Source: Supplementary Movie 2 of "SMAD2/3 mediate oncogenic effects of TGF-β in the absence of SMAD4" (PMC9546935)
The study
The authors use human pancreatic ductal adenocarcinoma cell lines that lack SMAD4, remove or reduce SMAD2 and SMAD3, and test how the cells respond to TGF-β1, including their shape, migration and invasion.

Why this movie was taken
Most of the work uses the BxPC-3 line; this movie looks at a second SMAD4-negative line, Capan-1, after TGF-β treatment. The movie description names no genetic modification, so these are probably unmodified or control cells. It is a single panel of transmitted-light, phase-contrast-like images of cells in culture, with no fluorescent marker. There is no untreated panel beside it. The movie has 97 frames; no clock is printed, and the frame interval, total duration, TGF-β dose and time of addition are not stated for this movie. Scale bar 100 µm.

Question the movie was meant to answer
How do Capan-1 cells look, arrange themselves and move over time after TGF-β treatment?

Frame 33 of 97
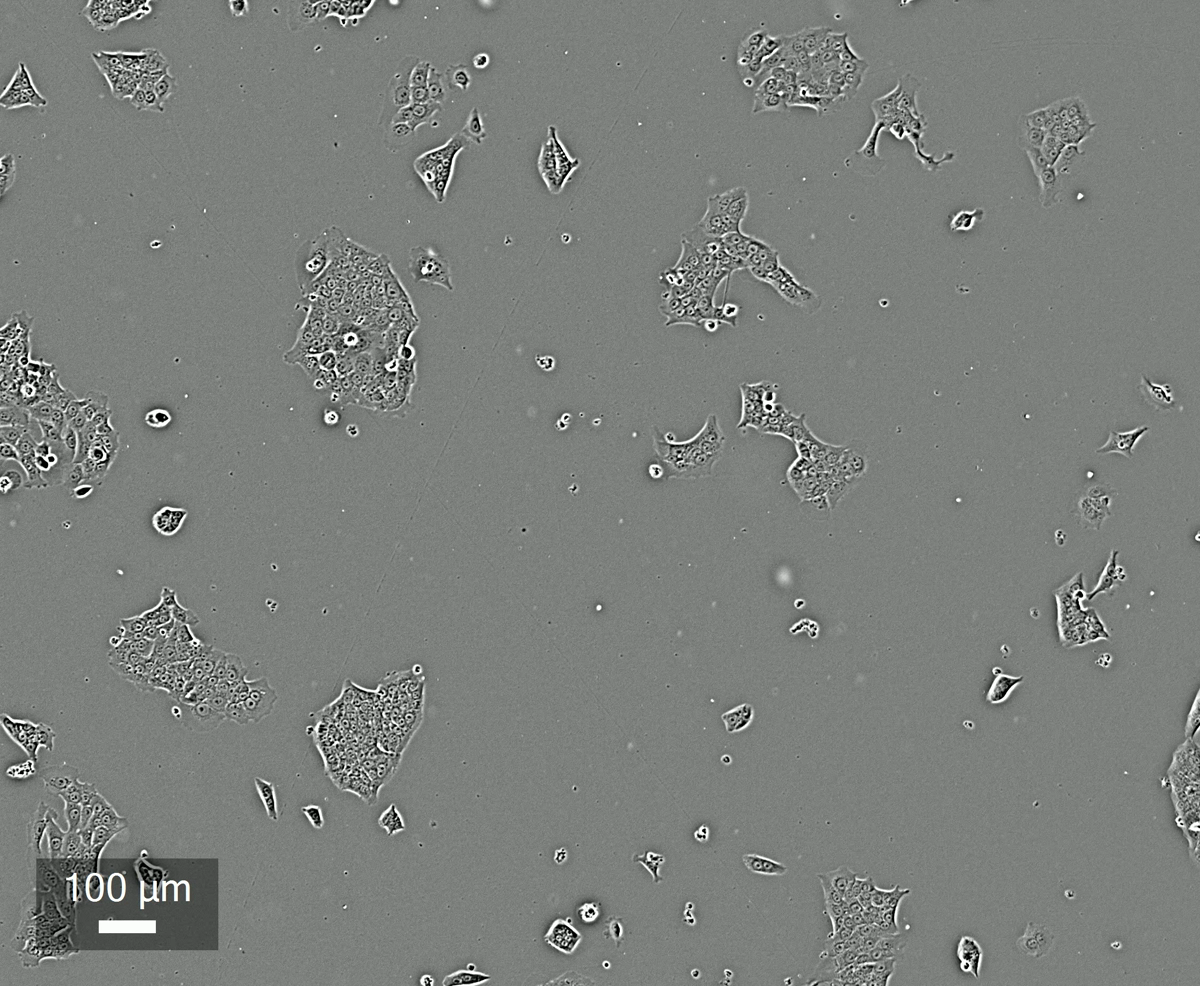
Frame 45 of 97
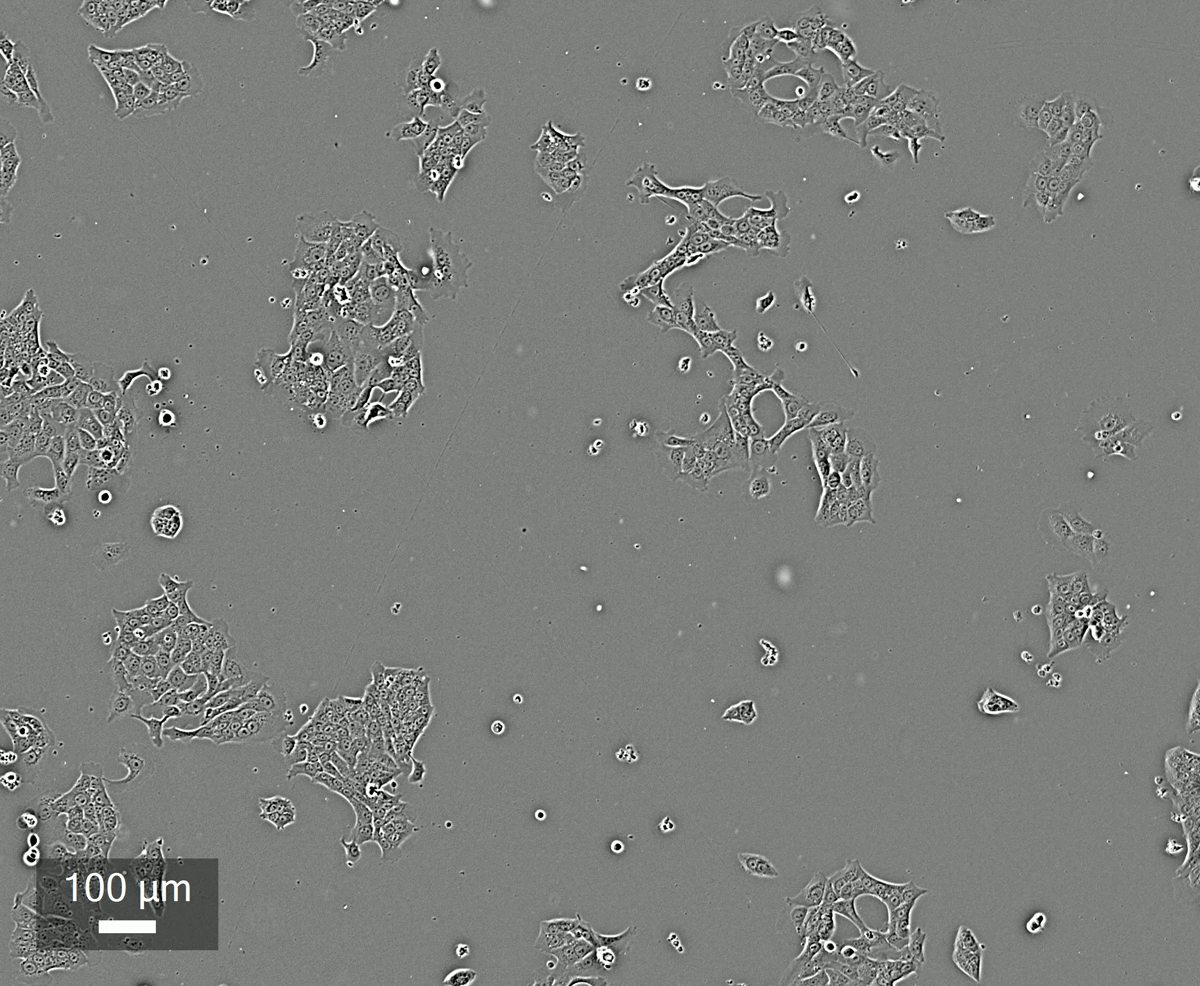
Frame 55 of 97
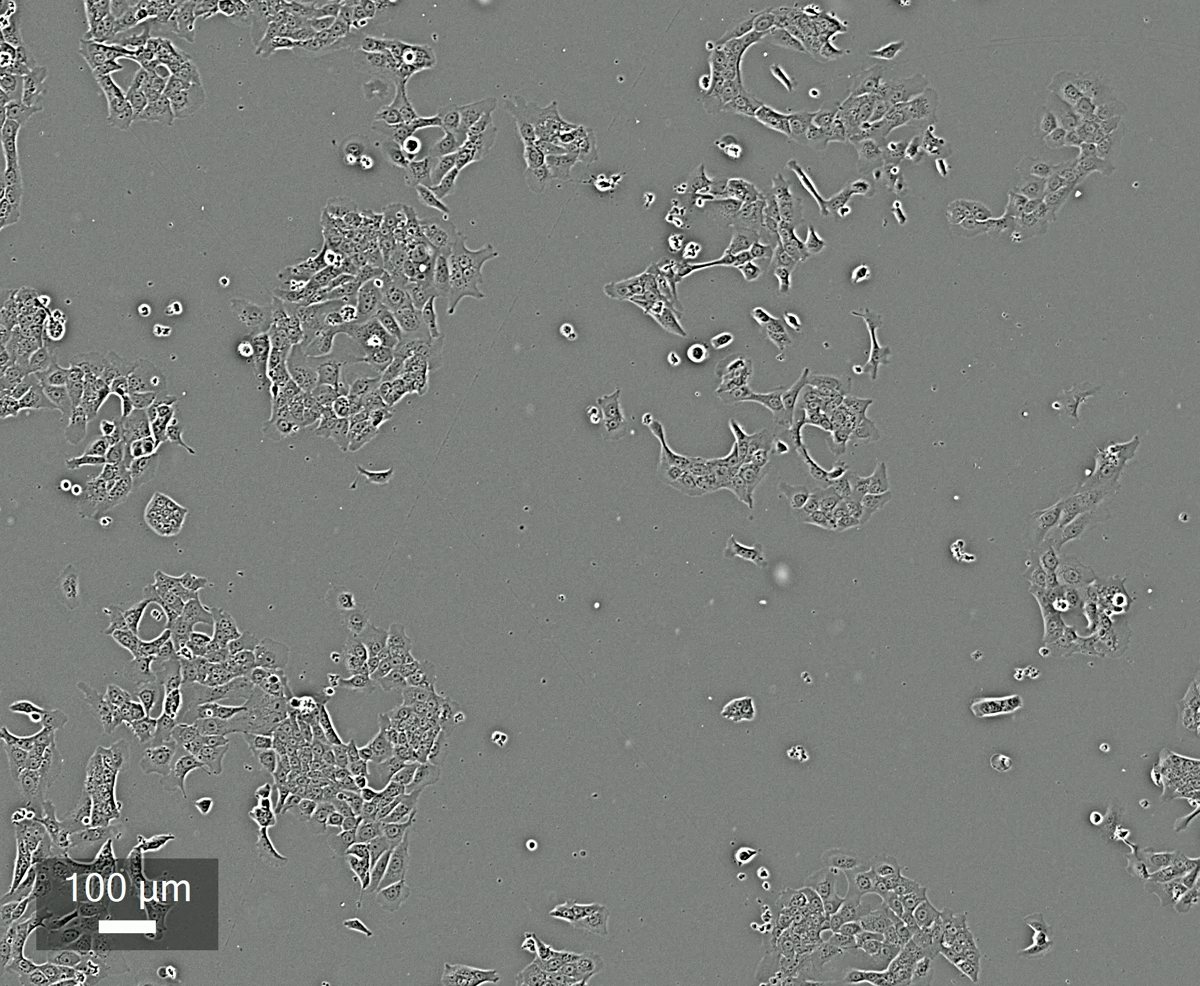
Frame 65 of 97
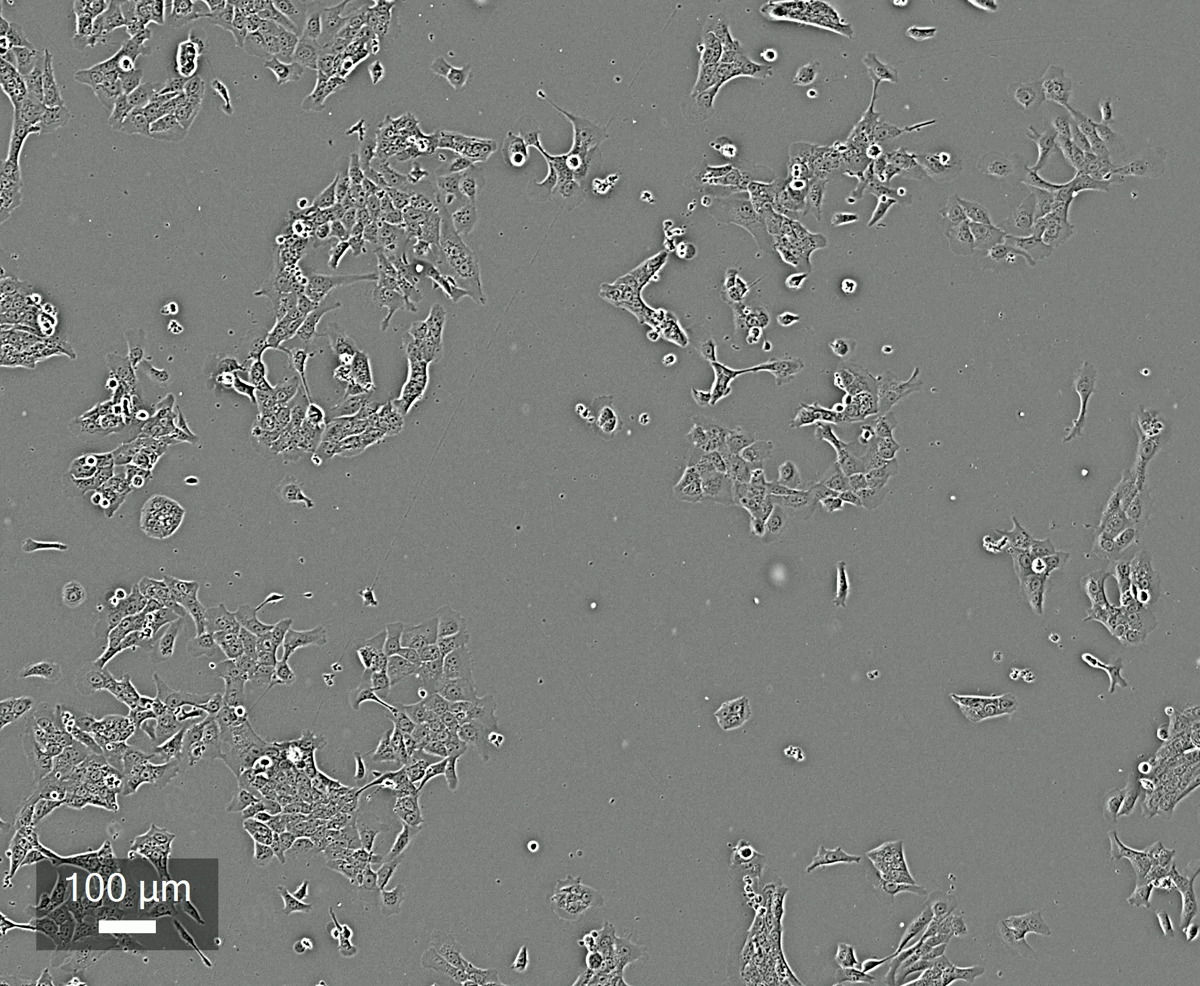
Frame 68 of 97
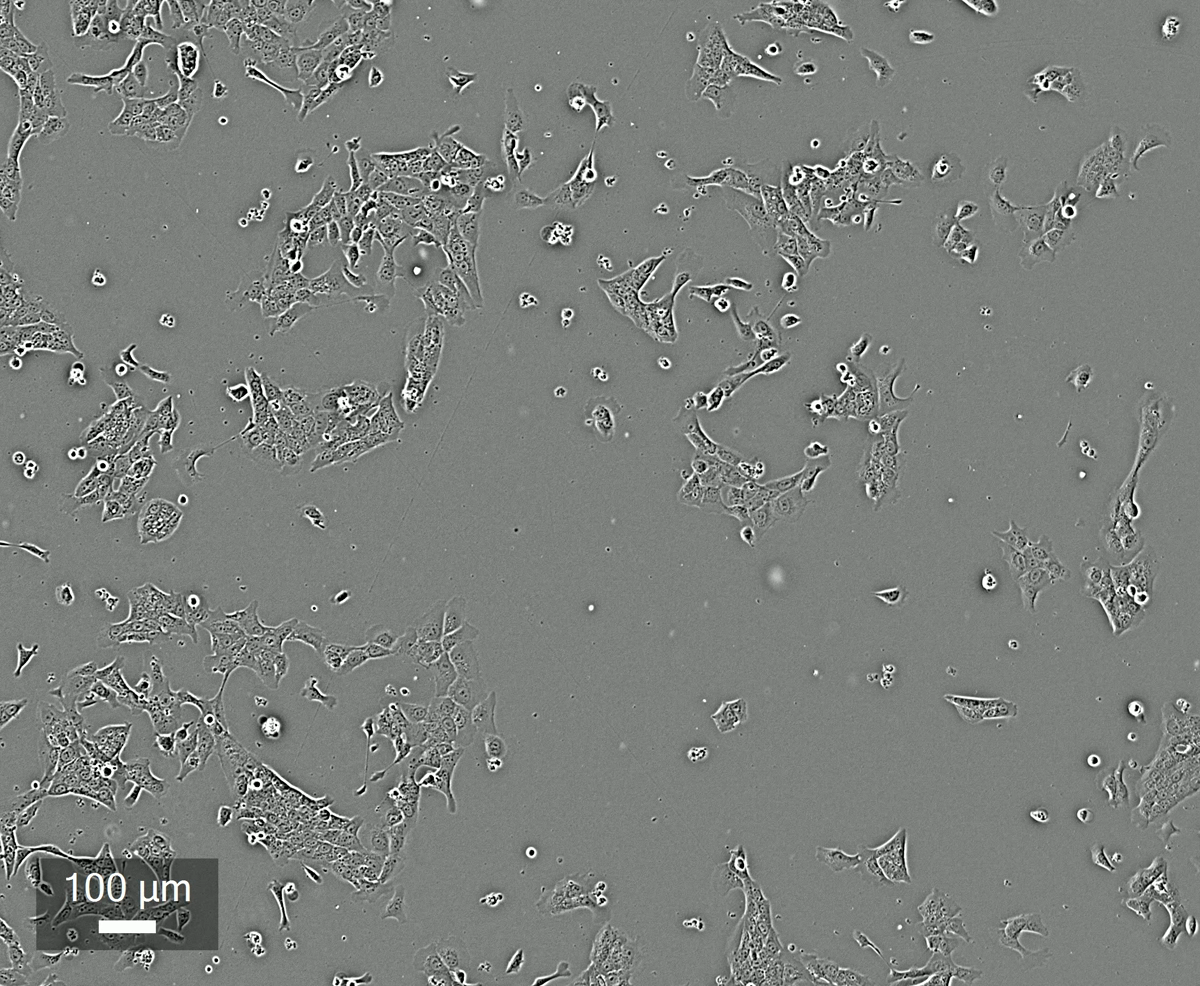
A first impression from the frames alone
Islands spread and fuse, open rounded holes, then break up their rims: a dewetting-like sequence. Frames: smooth, flat islands (about 22-36) become ragged, open rounded gaps (about 45-65), gather cells into thick rims or straps (58-68), and then lose the rims at narrow necks, leaving compact pieces. My earlier estimate was that cell-covered area rises and later falls, which partner exchange alone would not explain. Established: in other epithelial systems, an adherent sheet can retract when contractility outweighs substrate adhesion, and island size affects this. Inference: TGF-β signalling without SMAD4 might raise contractility while leaving cadherin adhesion partly intact, so the output would be active dewetting and fragmentation instead of scattering. Ageing, damage or ordinary growth of the islands could give the same sequence.

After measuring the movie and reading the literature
Islands of cancer cells open from within
In one movie of TGF-β-treated Capan-1 pancreatic cancer cells, two islands followed closely were continuous sheets that opened large holes in their middles and later broke into strips; the cause, and whether TGF-β is needed, cannot be tested because there is no untreated movie.

What cannot be tested comes first. There is no untreated Capan-1 movie, no SMAD2/3-depleted movie, no myosin inhibition and no force measurement. Nothing below shows that TGF-β, SMAD4 loss or contractility causes the event.

What is seen: Capan-1 islands spread and fuse until about frame 45. Two of the three regions I followed in fine steps were continuous sheets that then opened inside. The lower-left hole goes from nothing at frame 51 to 58 µm at 54 and is 62 µm at 64, by then joined to a neighbouring gap. The left-centre hole grows irregularly, 39 µm at 58, 21 at 60, 115 at 68, and its ring is in at least three pieces by 71-77. In the third region, rings arose at least partly by arms joining. Field-wide, island solidity falls from 0.80 to 0.50. Covered area falls only about 8% from its peak, so that part of the first reader's claim is weak.

Does the sheet retract, as in edge dewetting, or tear? Of seven readable outer-edge rays in two islands, five advance while the hole opens and two are flat or recede; four of the five then run out of range. In the lower-left island, cells at the future hole are long, parallel and slit apart before it opens, and one strap later disappears between two frames. I favour internal rupture at about 50%. Later compaction of the pieces still resembles dewetting.

Cell death is a serious rival. Rounded bodies double late, and a cruder count already rises during the left-centre opening. BxPC-3 has more rounded bodies without fragmenting, which argues against death alone. Loose migration with chance parting also remains possible.

In the BxPC-3 movie one followed hole reaches 58 µm and is about closed at frame 66. But other gaps remain there at the end, and some Capan-1 openings change or close. A difference in healing is therefore only a lead.

The source paper says Capan-1 cells migrate in groups. Fig. 3, Fig. S3 and the passages read show no holes; Fig. S2 was known from text and legend only. The nearest opened paper describes contractility-driven holes followed by dewetting in smooth muscle sheets; models treat holes that close or persist. Only the setting is new. The deciding test is untreated and SMAD2/3-depleted Capan-1 beside treated cells, with and without myosin inhibition, scoring opening and closing of every hole.

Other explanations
1. Cell death opens holes and cuts rims (about 25%). For: bright rounded bodies go from about 30 (frames 12-52) to 60-69 (77, 92, 97); a cruder bright-spot count already rises from 253 at frame 49 to 325 at 57 and 466 at 69, during the left-centre opening; a bright body lies beside the lower tear at 50-51. Against: the rise follows the first lower opening at 52, and BxPC-3 has more such bodies (about 125-159 from frame 47) without fragmenting.
2. Ordinary loose collective migration, arms parting and rejoining by chance (about 25%). For: the right-of-centre region makes rings by joining arms; some left-centre and lower openings change or close between frames. Against: 2 islands were continuous before opening.
3. Ageing, used medium, low serum or light damage as the upstream trigger: not excluded; no untreated panel. It could act through any of the above.
4. Flat cells mistaken for holes: true for some smooth patches at 53-57 in the left-centre island (nuclei visible), not for the late openings.
5. Drift, splice or focus artefact: rejected.

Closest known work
Nearest opened: PMC10008632, smooth muscle sheets: contractility opens a hole, described as brittle fracture, then active dewetting; cells over the hole tear off; blebbistatin suppresses the resulting clusters. Same order of events; differs in cell type, confluent sheet and lifting into 3D clusters.
PMC13469578 (opened): model of spontaneous holes in monolayers that close or persist; cites MDCK holes on soft gels (Sonam 2023). Same: alignment at the hole, closing versus persisting. Differs: confluent, and high friction or stiff substrate suppresses holes.
PMC11378474 (opened): review describing Pérez-González 2019, E-cadherin-inducible MDA-MB-231 monolayers that spread then dewet with a 3D rim, and Douezan 2012, holes in monolayers on non-adhesive substrate.
PMC5379206 (opened): HGF on MDCK islands; cites integrin and actomyosin pulling neighbours apart with E-cadherin expression kept. No hole described in passages read.
PMC7614076 (Sonam) was not available; Pérez-González 2019 was not opened.
Left as new: only the setting, SMAD4-negative Capan-1 islands in a TGF-β movie.

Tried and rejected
First texture mask flickered with video compression; replaced. Convex-hull area saturated at the crop edge. Automatic inscribed circle fell outside the left-centre island; replaced by hand-seeded holes. A check run-lengths miss interior gaps, so only outer-edge ends are used. Healing was not scored hole by hole across either field. Ten searches gave no report of TGF-β-treated Capan-1 islands tearing; they cover open titles and abstracts only. Withdrawn from my first report: the general statement that outer edges advance, and failed healing as what separates the two lines.

